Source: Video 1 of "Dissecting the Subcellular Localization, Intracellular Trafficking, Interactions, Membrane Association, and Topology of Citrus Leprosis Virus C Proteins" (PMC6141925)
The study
The authors express proteins of citrus leprosis virus C, tagged with fluorescent proteins, in Nicotiana benthamiana leaves by infiltrating Agrobacterium, and examine where each protein sits in the cell and how it behaves.

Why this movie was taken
It follows p29, the putative capsid protein, expressed on its own with eGFP at its C-terminus, in leaf epidermal cells, without virus infection or an organelle marker. Green is p29:eGFP. Red is not explained for this movie; it is probably chlorophyll autofluorescence from chloroplasts. Single panel, confocal microscope; imaging was generally about 72 h after infiltration. Arrows were added by the authors: red for structures they call punctate bodies, white for one they call an inclusion body. The methods give one frame every 10 s and about 50 frames per video; this file has 40 and no printed clock. The paper does not say whether the focal plane was held constant. Scale bar 50 µm.

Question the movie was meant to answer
Do p29:eGFP structures change position in the cell over time, and if so, how do the different kinds compare?

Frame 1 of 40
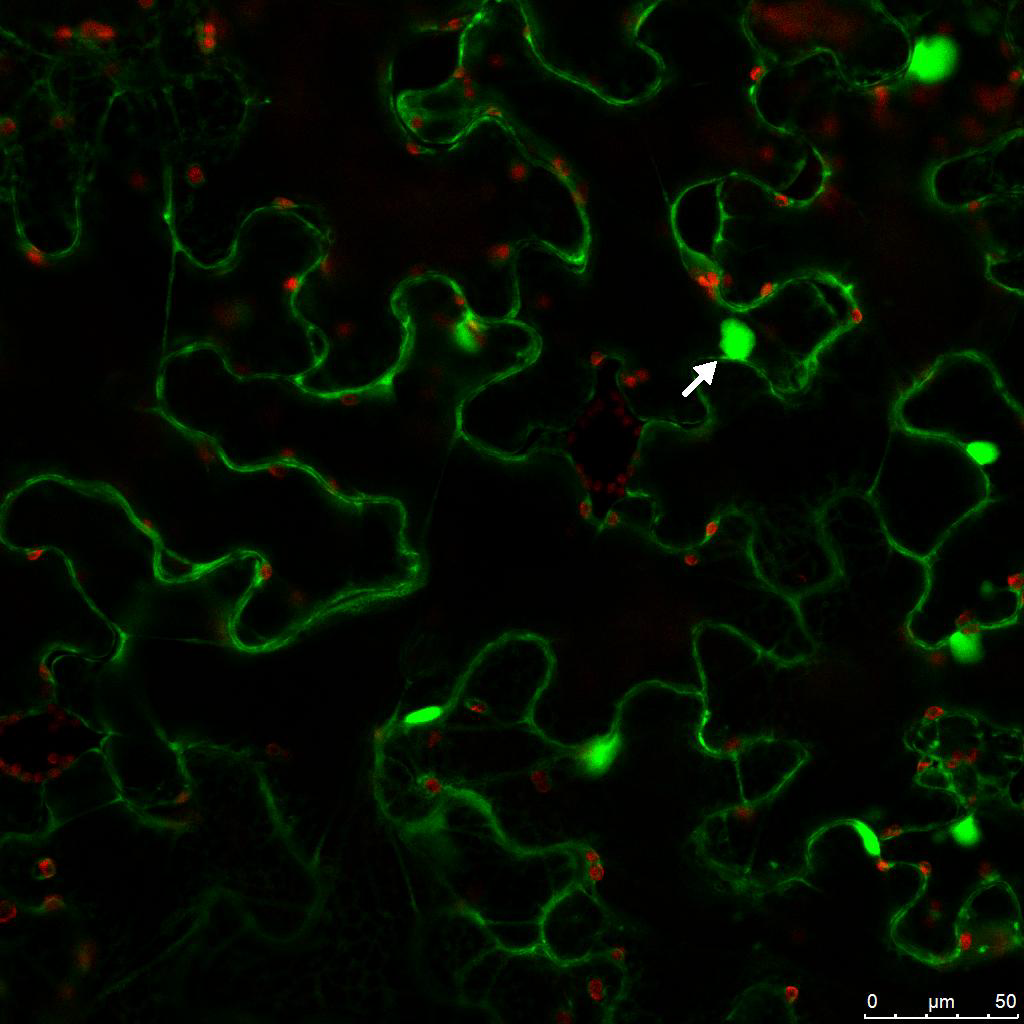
These are leaf epidermal cells of *N. benthamiana*, interlocked like jigsaw pieces and each filled mostly by a central vacuole. Their cytoplasm is squeezed into a thin layer beneath the wall and into strands crossing the vacuole. In living epidermal cells of this kind, myosins pulling along actin keep that cytoplasm streaming, so small bodies can be carried quickly while large or anchored ones lag. Agrobacterium has delivered the p29:eGFP gene, and no other viral protein is present, so any assembly or movement needs only the p29:eGFP fusion, at the level made here, and the host's machinery.

At this moment p29:eGFP occupies two main pools. A weaker one traces the lobed cell margins and the strands, which fits cytoplasm. Where the focal plane grazes the cell surface it forms a fine mesh resembling cortical ER, so some is probably on membranes; the related CiLV-C2 p29 is a peripheral membrane protein (PMC7922530). A concentrated pool sits in compact bodies, several roughly 10–15 µm across, lying against the cell periphery, including the arrowed inclusion body. They are probably p29 aggregates, but without a nuclear marker some could be nuclei. Chloroplasts, judged by probable chlorophyll autofluorescence, dot the cortex and line the stomatal guard cells, which show little p29.

One frame cannot show motion; the test is whether large bodies stay put while smaller ones travel.

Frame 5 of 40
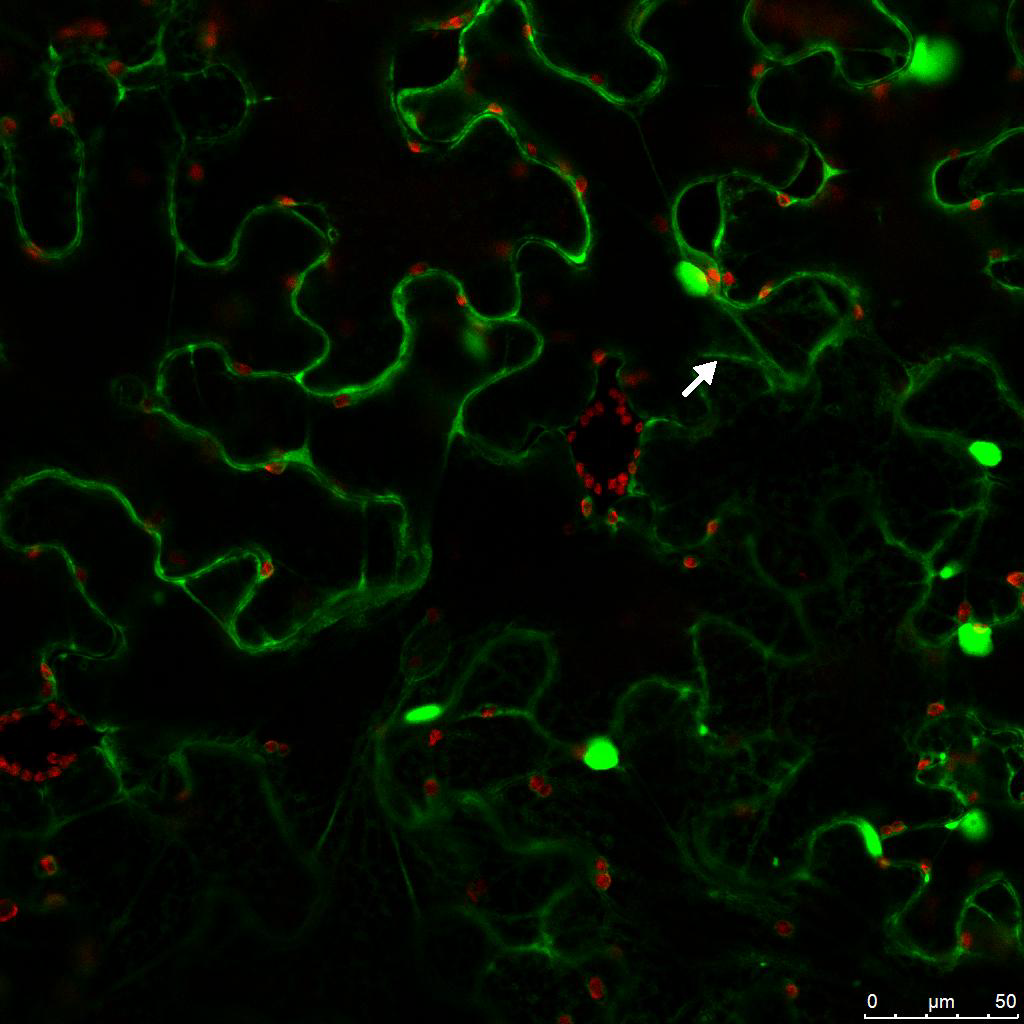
The arrowed inclusion body is being carried along its cell, so large size alone does not immobilise p29:eGFP structures. It leaves the stationary arrow, stretches into a teardrop, and slips past a nearly stationary chloroplast cluster. It covers about 25 µm; at the stated 10 s per frame that averages roughly 0.6 µm/s, but nearly half of the distance comes in the last step. Cell outlines hold their positions, ruling out tissue drift. Actin–myosin transport or streaming probably drives it, with slow-then-fast progress suggesting uneven pulling or release from an obstacle. Its reshaping implies a deformable body, though a motile nucleus could behave similarly.

In a cell to its right, a smaller p29 body also shifts about 14 µm, while several other large bodies barely move, so attachment or local flow probably matters as well as size. The focal plane appears to shift: guard-cell chloroplasts sharpen and some cell margins fade, so brightness changes there need not mean p29 redistribution.

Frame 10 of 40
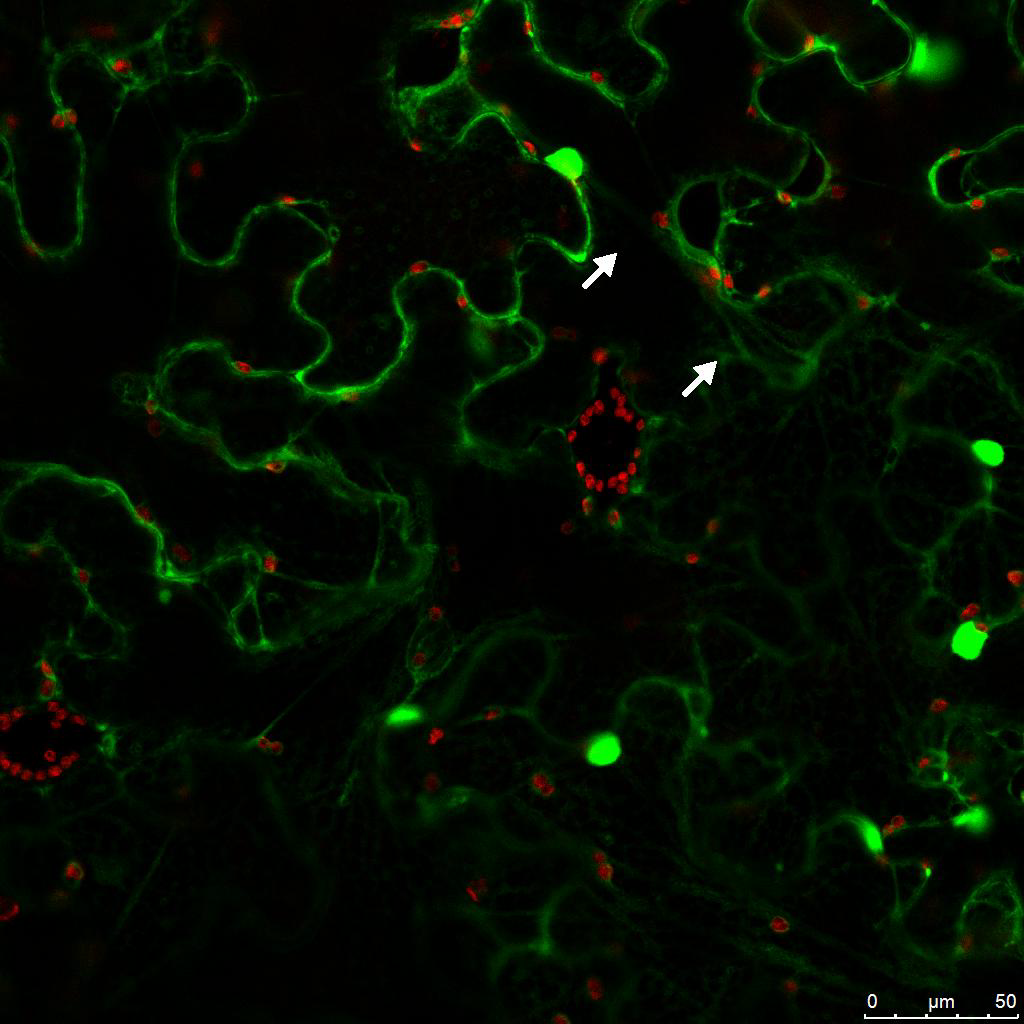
The inclusion body now leaves the margin and crosses the open part of its cell to the opposite lobed margin, about 55 µm in roughly 50 s (at 10 s per frame). It speeds up to about 1.7 µm/s mid-crossing, then halves its pace on reaching the margin and continues along it. The nearby chloroplasts and cell outlines stay put, so this is selective transport inside the cell. Such speeds fit actin–myosin-driven streaming, probably along a strand or thin cytoplasmic layer too faint to resolve; slowing may reflect a change of track or drag in the margin. The body is rounder mid-crossing and angular at the margin, supporting a deformable body. Speed alone does not exclude a nucleus.

In the cell to the right, the smaller p29 body runs unevenly for about 26 µm along a strand toward a nearly stationary large body, at up to about 1.2 µm/s. In the last step it is probably the fainter, drawn-out streak about 8 µm further on, now only some 10 µm from the large body. It may be stretching in the flow or leaving focus; contact between the two is not seen. Most other large bodies barely move, so size still does not predict mobility.

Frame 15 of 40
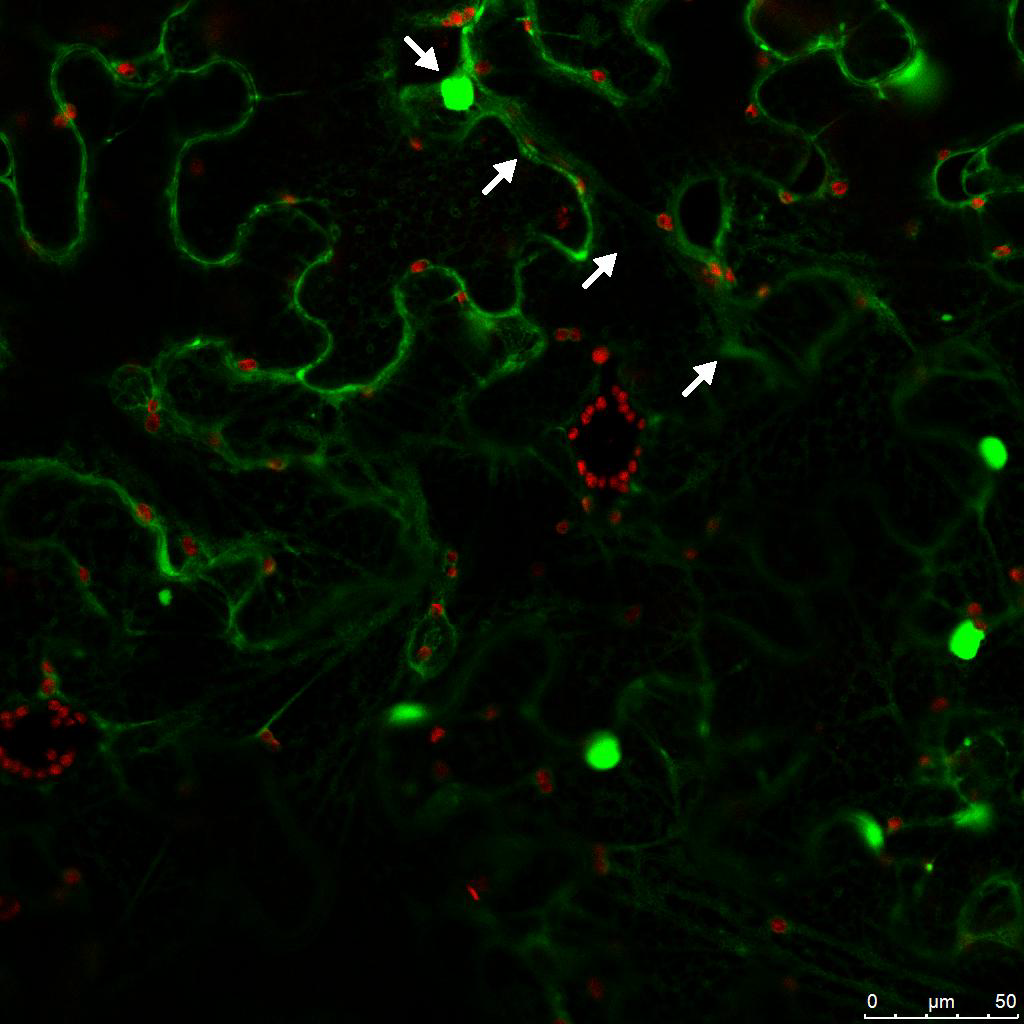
The inclusion body keeps travelling along the lobed margin, then nearly stalls where several cytoplasmic strands meet. It covers about 38 µm in the first three steps (roughly 1.0–1.5 µm/s at 10 s per frame), then only about 3 µm in each of the last two. Host transport has probably weakened there, or the body is wedged or tethered at the junction. Its outline changes along the way, again suggesting it is deformable. Its identity remains unresolved, as a nucleus could also pause there.

In a neighbouring cell, what is probably one small p29 body leaves one margin and crosses toward the opposite one at up to about 1.6 µm/s, then is lost, perhaps out of focus. A strand becomes visible along this path, suggesting the remodelling cytoplasm supplies a track, though focus may contribute.

By contrast, a small body in the cell below stays put, as do most large ones, strengthening the view that local attachment and flow matter as well as size.

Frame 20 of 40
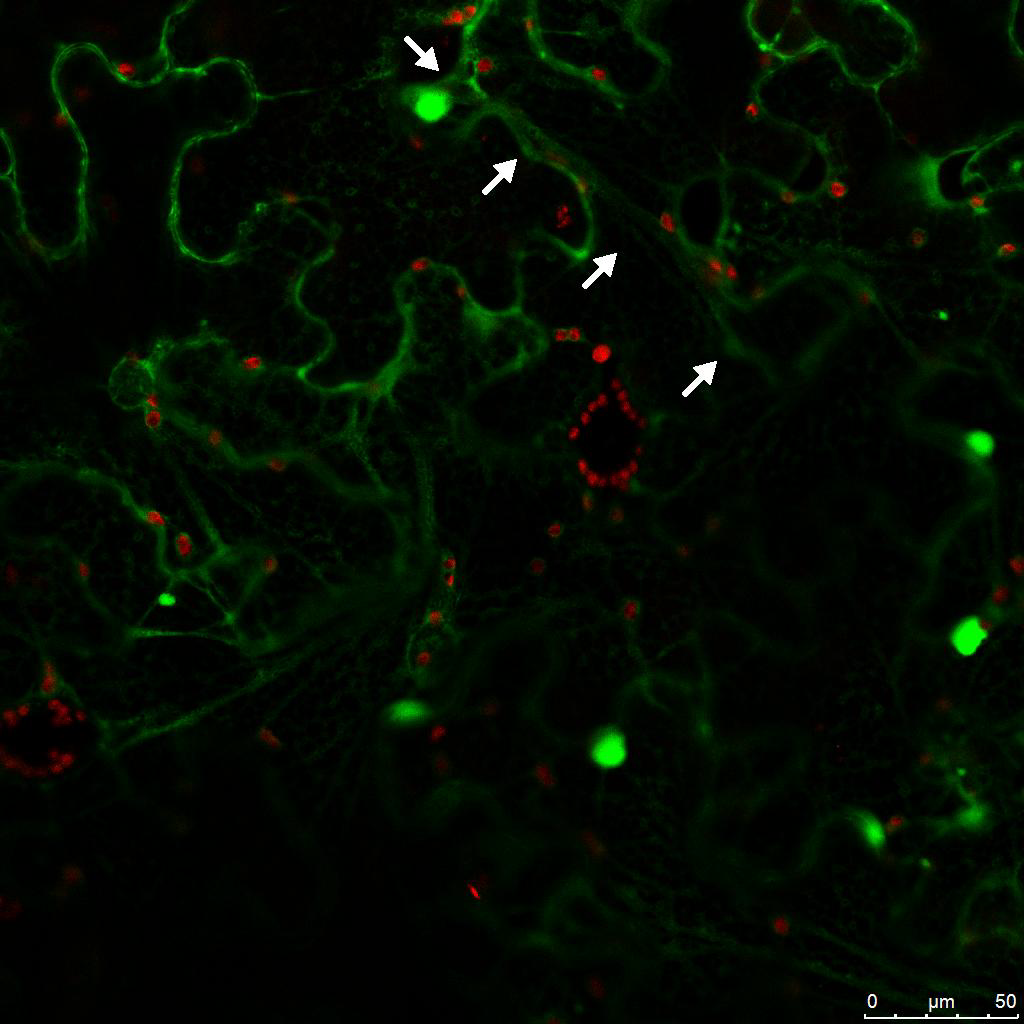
The inclusion body has left the fast stream and only creeps, moving about 9 µm away from the strand junction into the adjacent lobe over roughly 50 s, near 0.2 µm/s at 10 s per frame. It was therefore not firmly tethered at the junction; it has probably entered a region of weak flow or high drag. Its rounder, hazier outline may partly reflect leaving the focal plane. A long strand now stands out along part of its earlier route, supporting strand-guided transport, though the strand may have thickened afterward.

The cytoplasm itself is remodelling: in the cell below, strands branch from the lobed margin into the vacuole region and change their layout within tens of seconds, consistent with a dynamic actin scaffold. Yet the small p29 body there barely moves as the strands around it rearrange. In another cell, what is probably a large, out-of-focus body shifts about 30 µm and then settles by a margin. Most other large bodies move only slightly. Both sizes thus alternate or differ in mobility according to local conditions.

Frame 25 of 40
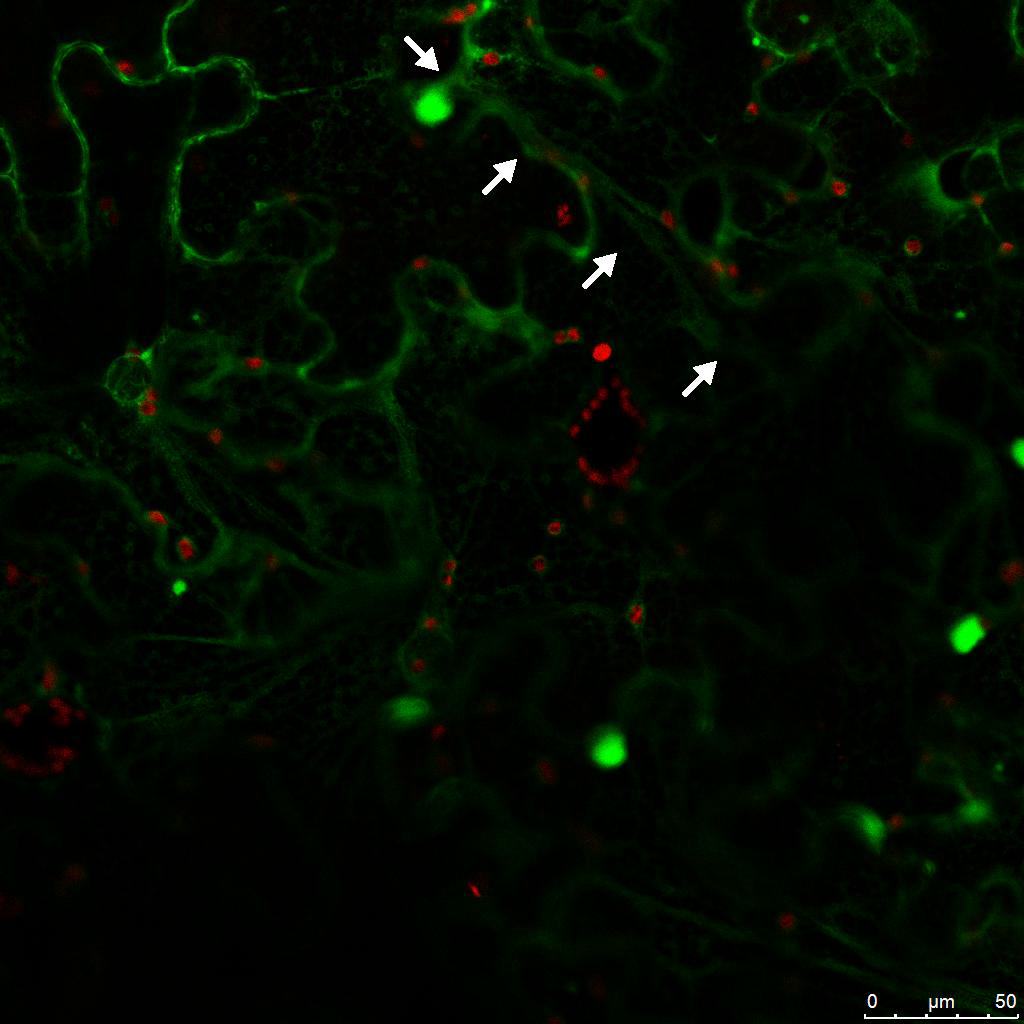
The inclusion body has now come to rest: it stays within about 1 µm of its position in the lobe it crept into, so its journey ends, at least for now, in a pause rather than a continuous circuit. Cytoplasmic flow continues around it. Strands along its earlier route keep widening and splitting, which suggests that it is poorly coupled to active actin–myosin streaming there, whether by weak local flow, drag or tethering.

A different large p29:eGFP body, previously almost still at a cell margin, starts to move. It picks up from near 0.1 to about 0.6 µm/s (at 10 s per frame) as it heads out of view, while its cell outline holds still. The same class of structure can thus switch between rest and transport.

In the cell with remodelling strands, the small body shifts about 6 µm and rounds up as strands near it vanish, probably pulled by their rearrangement. Another small body barely moves until a final step of about 4 µm. Start-and-stop motion thus occurs at both sizes.

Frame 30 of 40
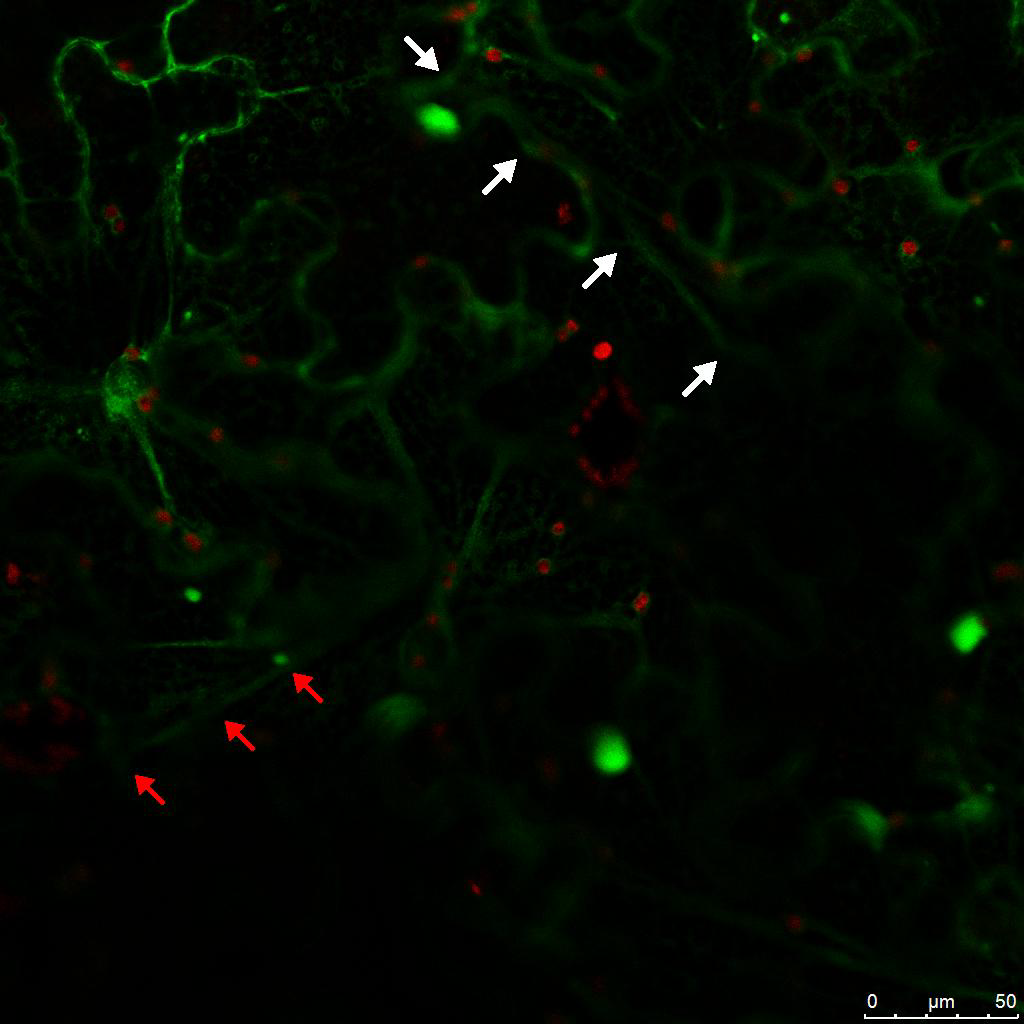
A small p29:eGFP body, the arrowed punctate body, now moves faster than anything measured so far. It appears at a cytoplasmic junction near the guard cells, then runs about 34 µm and 26 µm in successive steps (roughly 3.4 and 2.6 µm/s at 10 s per frame), about twice the inclusion body's peak speed. Its path follows a strand already visible before the run, stronger evidence that strands guide transport, probably by actin–myosin streaming.

Small size alone does not explain this: another small body nearby creeps only about 5 µm over the whole interval. The inclusion body also creeps about 5 µm and elongates, so its rest was temporary, while two other large bodies hardly move.

A round structure about 15 µm across in a neighbouring cell, probably a nucleus, carries p29 around its rim before signal covers its face as a strand thickens beside it. If so, the solid bright bodies are less likely to be nuclei.

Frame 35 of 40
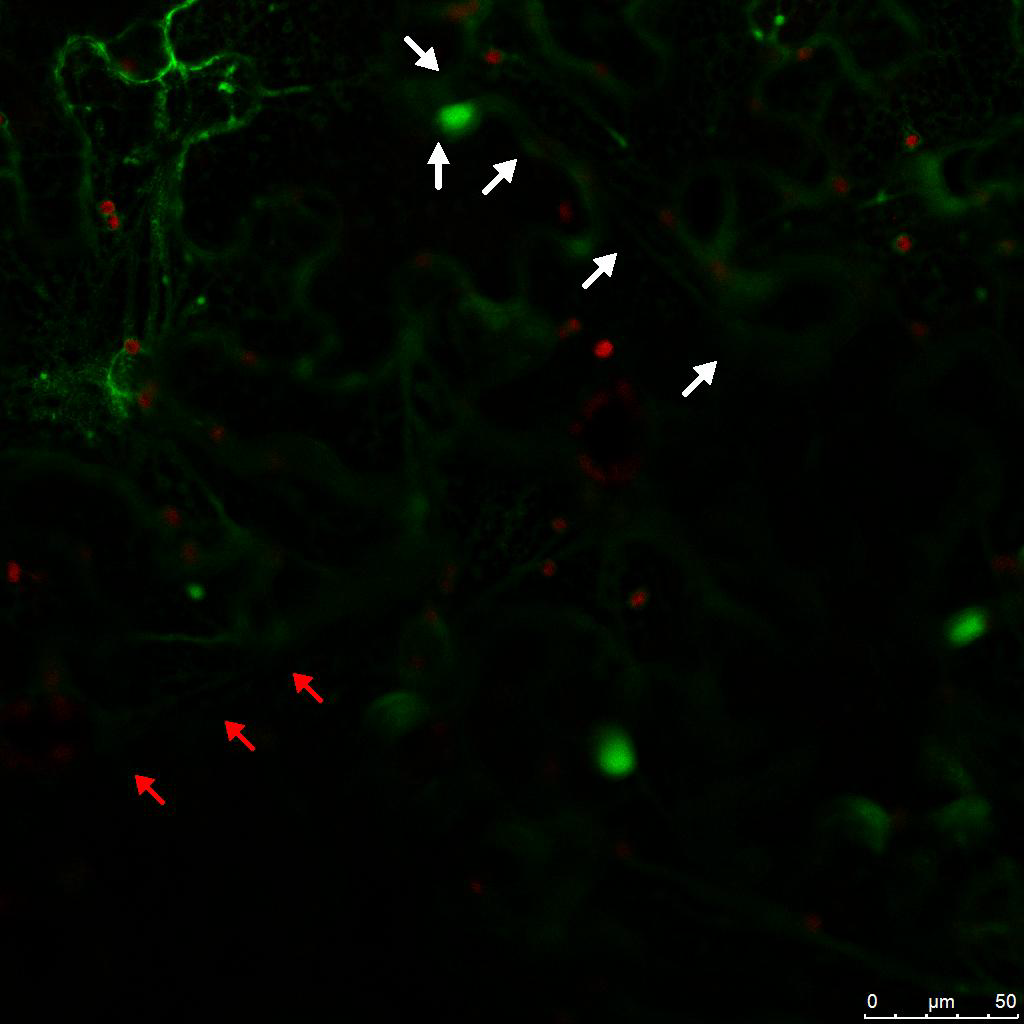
The cell holding the probable nucleus is rebuilding its transport scaffold. The thick strand running from the nucleus frays into thin threads and largely disappears within about 30 s (at 10 s per frame), while the strand on the opposite side opens into several parallel ones. Actin-bundle turnover and redirected streaming are the likely causes. The round structure and the chloroplasts against it stay put, and p29 thins from its face to a rim around a darker interior. This strengthens the case for a nucleus with p29 mostly outside it, though it cannot identify the solid bodies in other cells.

At the far end of those parallel strands, in what appears to be a lobe of the same cell, a small p29 body leaves the margin and crosses the lobe as new strands appear there. It covers about 19 µm in three steps, at up to 0.8 µm/s, then nearly stops among the strands, so it probably rides the remodelling cytoplasm. Other small bodies are slower: one near the nucleus drifts about 6 µm, and another lower down only about 1 µm. The fast punctate body is gone one frame after its run; onward transport and loss of focus are both possible.

The inclusion body also creeps about 6 µm (roughly 0.1 µm/s), its long axis tilting as it goes, so it is not rigidly anchored. Another large body reorients almost in place, suggesting weak local forces without sustained transport.

